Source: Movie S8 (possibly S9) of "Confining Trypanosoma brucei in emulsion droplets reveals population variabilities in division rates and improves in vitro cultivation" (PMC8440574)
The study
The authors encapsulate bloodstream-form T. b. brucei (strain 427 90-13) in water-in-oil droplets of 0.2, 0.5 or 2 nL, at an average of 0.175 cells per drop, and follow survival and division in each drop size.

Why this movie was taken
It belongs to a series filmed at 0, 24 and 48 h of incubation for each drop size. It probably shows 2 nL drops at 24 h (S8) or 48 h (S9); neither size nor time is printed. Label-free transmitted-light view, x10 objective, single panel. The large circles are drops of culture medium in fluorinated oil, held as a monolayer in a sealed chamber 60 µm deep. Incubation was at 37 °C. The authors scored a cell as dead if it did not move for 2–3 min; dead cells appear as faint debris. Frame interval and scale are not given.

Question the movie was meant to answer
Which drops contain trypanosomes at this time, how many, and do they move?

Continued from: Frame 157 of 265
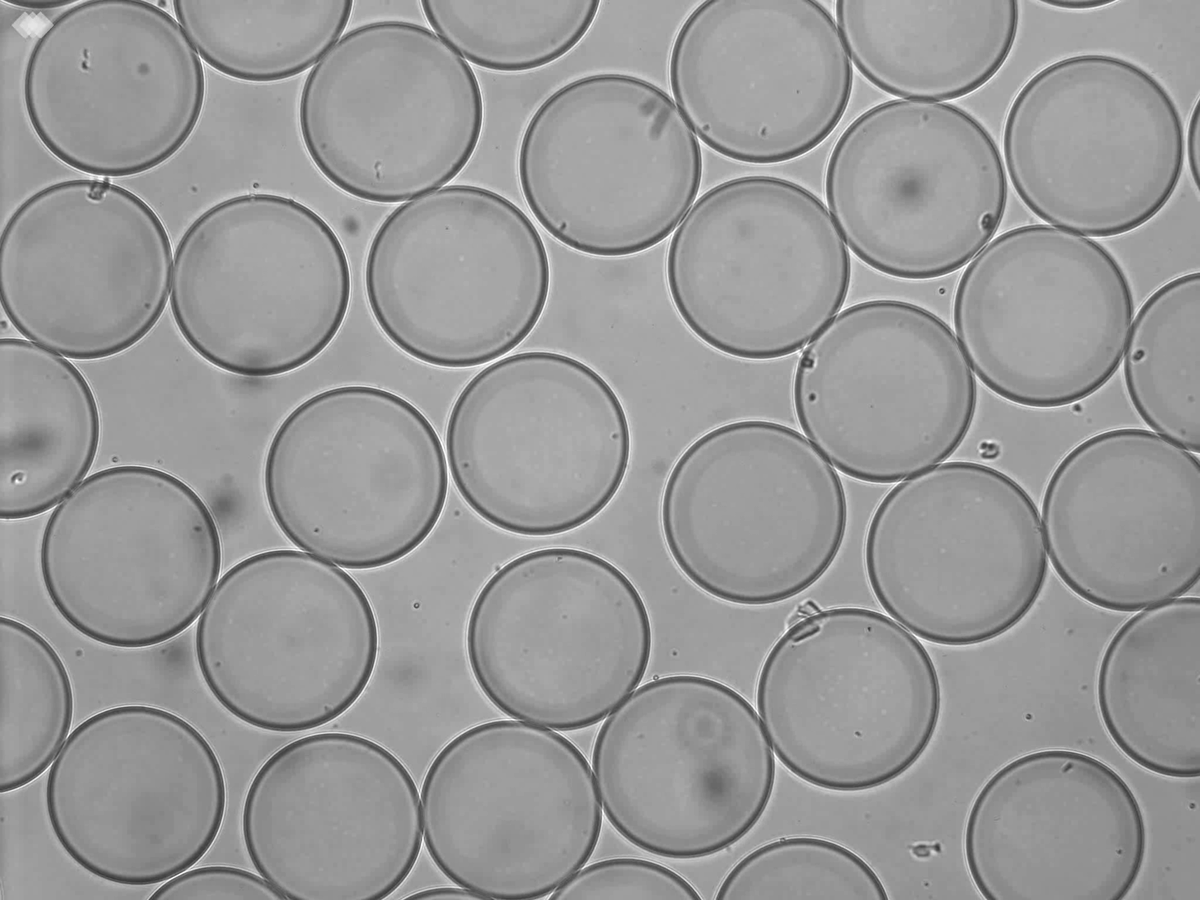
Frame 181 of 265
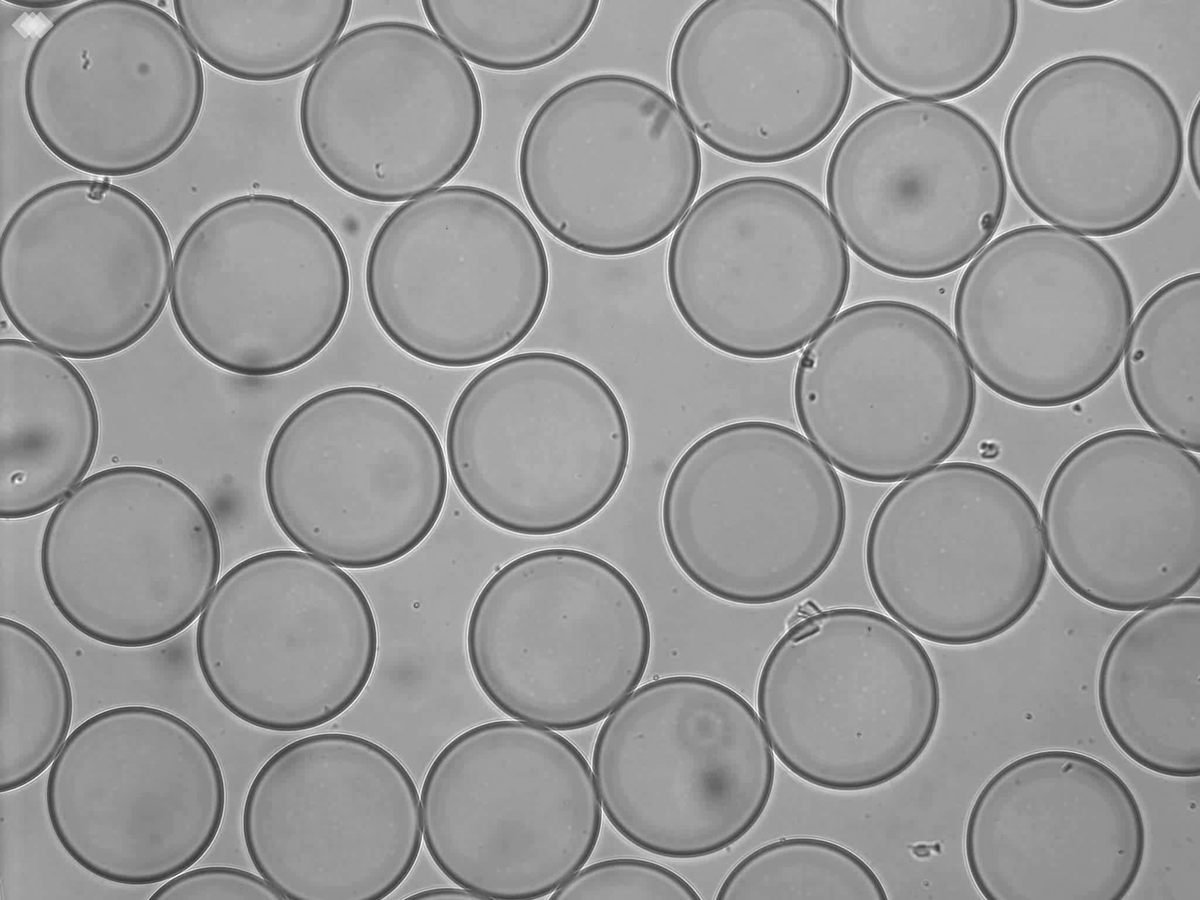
The trypanosomes are still bending without swimming off. The upper-left body goes from a hooked outline back to a zigzag, and the one near the lower rim of the neighbouring drop straightens out its curl and bends into an open C. Returning to an earlier kind of shape suits a repeating bend better than steady drift or gradual collapse.

The third cell, near the lower rim of a drop in the upper right half, bends from a slanted rod into a clear hook, late in the interval, while particles in nearby drops keep their form. A body that changes its own curvature is more likely a living cell than tilting debris. Its drop holds a second body, close against the drop's edge, which turns and now sits slightly clear of the rim; it too may be a cell, so this drop may have received two founders.

The rod in the lower-right drop stays still, and no cell visibly divides. Counting the shorter bodies that keep changing form, seven drops show possible signs of life, with one or two bodies each.

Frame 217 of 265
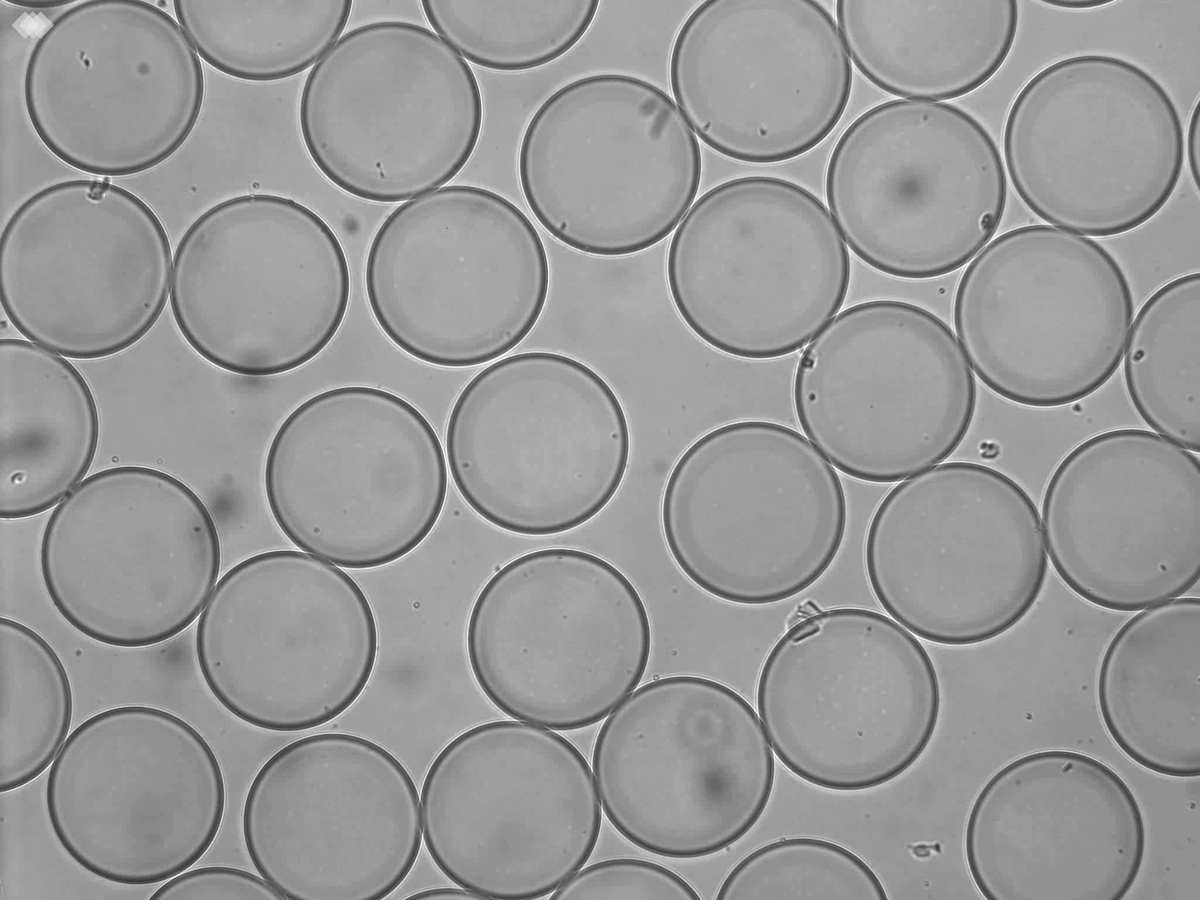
The two clearest trypanosomes keep bending in place, so their flagella are probably still powered, but they make no headway. The upper-left body goes from a zigzag to a slanted pair of dark segments, much like the form it took early in the movie. The one near the lower rim of the neighbouring drop opens from a C into an upright, broken line.

These breaks probably do not mark division, because the same body has looked split and then more continuous before. A twisted cell rolling so that parts leave focus explains that better than cytokinesis, although two attached daughters remain possible.

The third cell, in the upper right half, draws its hook into a compact, notched shape, while the second body in its drop swings out from the rim as a short rod. Such opposite changes in one drop cannot come from focus alone, even though the field is drifting slowly back into its earlier focus. In the drop between these cells and the first two, the rim body has moved clearly further along the inner edge. The rod in the lower-right drop remains still.

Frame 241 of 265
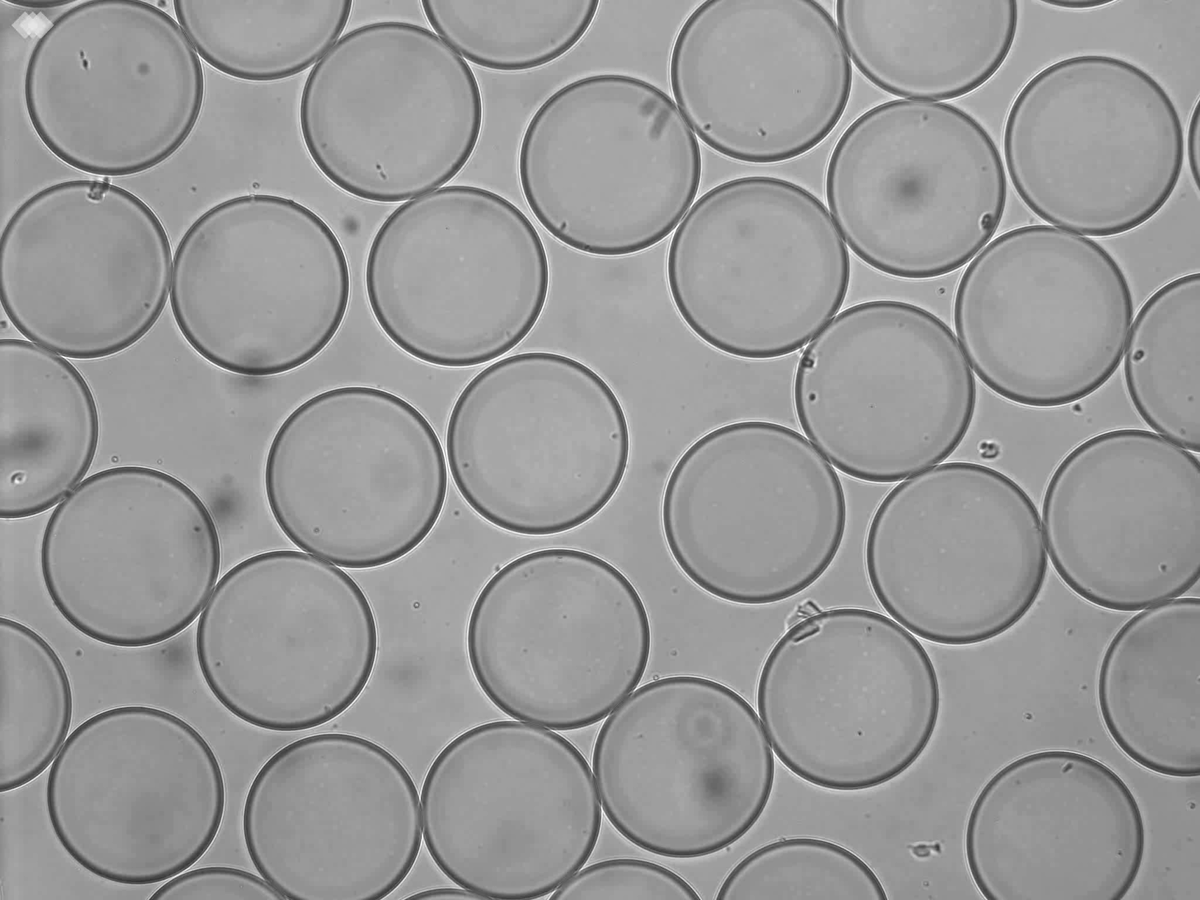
The two clearest trypanosomes are still changing shape in place, so flagellar beating probably continues, with no sign of directed swimming or of collapse. In the upper-left drop, the slanted, offset segments line up into a thinner, nearly upright body. Near the lower rim of the neighbouring drop, the broken line becomes a tilted pair of short, dark segments.

Both bodies now look two-part, so attached daughters deserve more weight than I gave them. In other work, late-dividing trypanosomes stay joined at their posterior ends while two flagella pull apart, which would jostle the pair without moving it far. One twisted cell, with its thin parts too faint to resolve, would look similar, and neither pair visibly separates.

The third cell, in the upper right half, changes only slightly, while the second body in its drop shortens from a rod into a dark spot, as a cell tipping on end would. The short body in the lower-right drop also changes outline, beside a rod that is still. Particles in the surrounding drops hold their form and position.

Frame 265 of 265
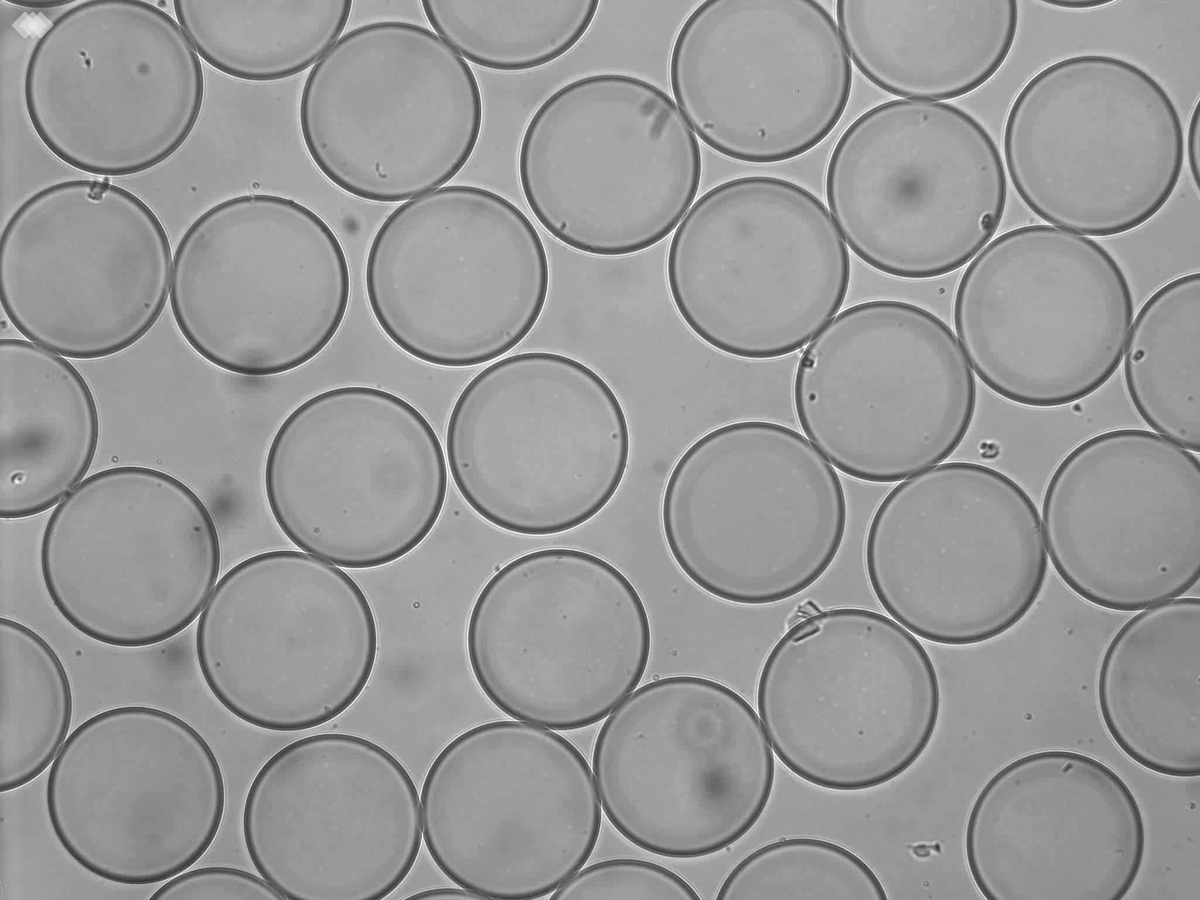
The two clearest trypanosomes are still bending in place as the movie ends, so their flagella probably remain powered without carrying them through the medium. In the upper-left drop, the thin, nearly upright body kinks back into a zigzag. Near the lower rim of the neighbouring drop, the tilted pair of segments bends into a hook. That near-continuous form weakens the attached-daughters reading: one twisted cell rolling partly out of focus explains both forms more simply, although a joined pair is not excluded.

The third cell, in the upper right half, goes from a slight hook to a more upright form, while the second body in its drop spreads into a pair of spots just off the rim. The short body in the lower-right drop fades to a faint arc, probably tipping out of focus. The rim body has by now crept roughly 35–40 µm along the inner edge of its drop, about one and a half body lengths. The rod in the lower-right drop never moved.

The movie therefore supports living cells in at least three drops and probably in as many as seven, with no visible division. These are probably founders at the start of incubation.

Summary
Each drop isolates one or a few founder trypanosomes, or none, in its own medium, so survival depends on glycolysis and on the waste a lineage tolerates. The flagellum, attached along the body, bends and rolls the cell as it beats; sustained beating normally drives swimming. No clock or frame interval is given, so times are frame numbers.

At frame 1, most drops appear empty. By frame 37, the cells in the upper-left drop and near the lower rim of its neighbour have changed shape and orientation, and they keep reworking their bends through frame 265 without travelling. The changes build smoothly over several frames, including 107–121. A third cell, in the upper right half, elongates, hooks and compacts, most clearly by 181, and a second body in its drop swings off the rim by 217. Short bodies in three more drops change form, and one in the rim of a further drop creeps about 35–40 µm along the edge over the movie. The rod in the lower-right drop never moves. No cell visibly divides; two-part outlines come and go.

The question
The movie mostly answers it. Three drops very probably contain living trypanosomes, and seven probably do, each with one or two bodies, while oil particles and debris in the same field stay fixed. Frames 1, 73, 181 and 265 show the movement best; frames 120–121 cannot establish motility. The drops are 2 nL by size. The same drops appear in two companion movies, where four of them hold roughly 7–16 cells, so this is probably the start of incubation (Movie S7) rather than 24 or 48 h. The remaining drops show no convincing cell, although ones out of focus could be missed.

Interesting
1. The clearest cells bend without swimming away. In mouse blood, tumbling trypanosomes stay within about a body length [PMC4752354], so this may be normal tumbling; short energy or tethering at the drop surface are alternatives. Movement is fairly certain; its cause is not. High-speed, higher-magnification imaging with focus stacks would separate these.

2. Founders seem to have unequal fates. In the companion movies, four of the seven drops have become crowded, the lower-right drop holds only a few bodies, and the upper-left drop and the one beside the crystals still hold only one or two. The upper-left founder was motile, so movement here does not predict division; a cytokinesis block or slow cycle could explain it. Differentiation to stumpy forms is less likely, because laboratory monomorphic lines have lost the density response [PMC3957582]. Confidence is moderate. DNA and kinetoplast staining of each drop would test it.

3. Loading looks random. Roughly 35–40 drops are wholly or partly visible, so about six should have received founders, and seven show probable life. There is no sign of early loss, though a few of the small bodies could be debris. Fluorescent cells counted at 0 h would settle it.

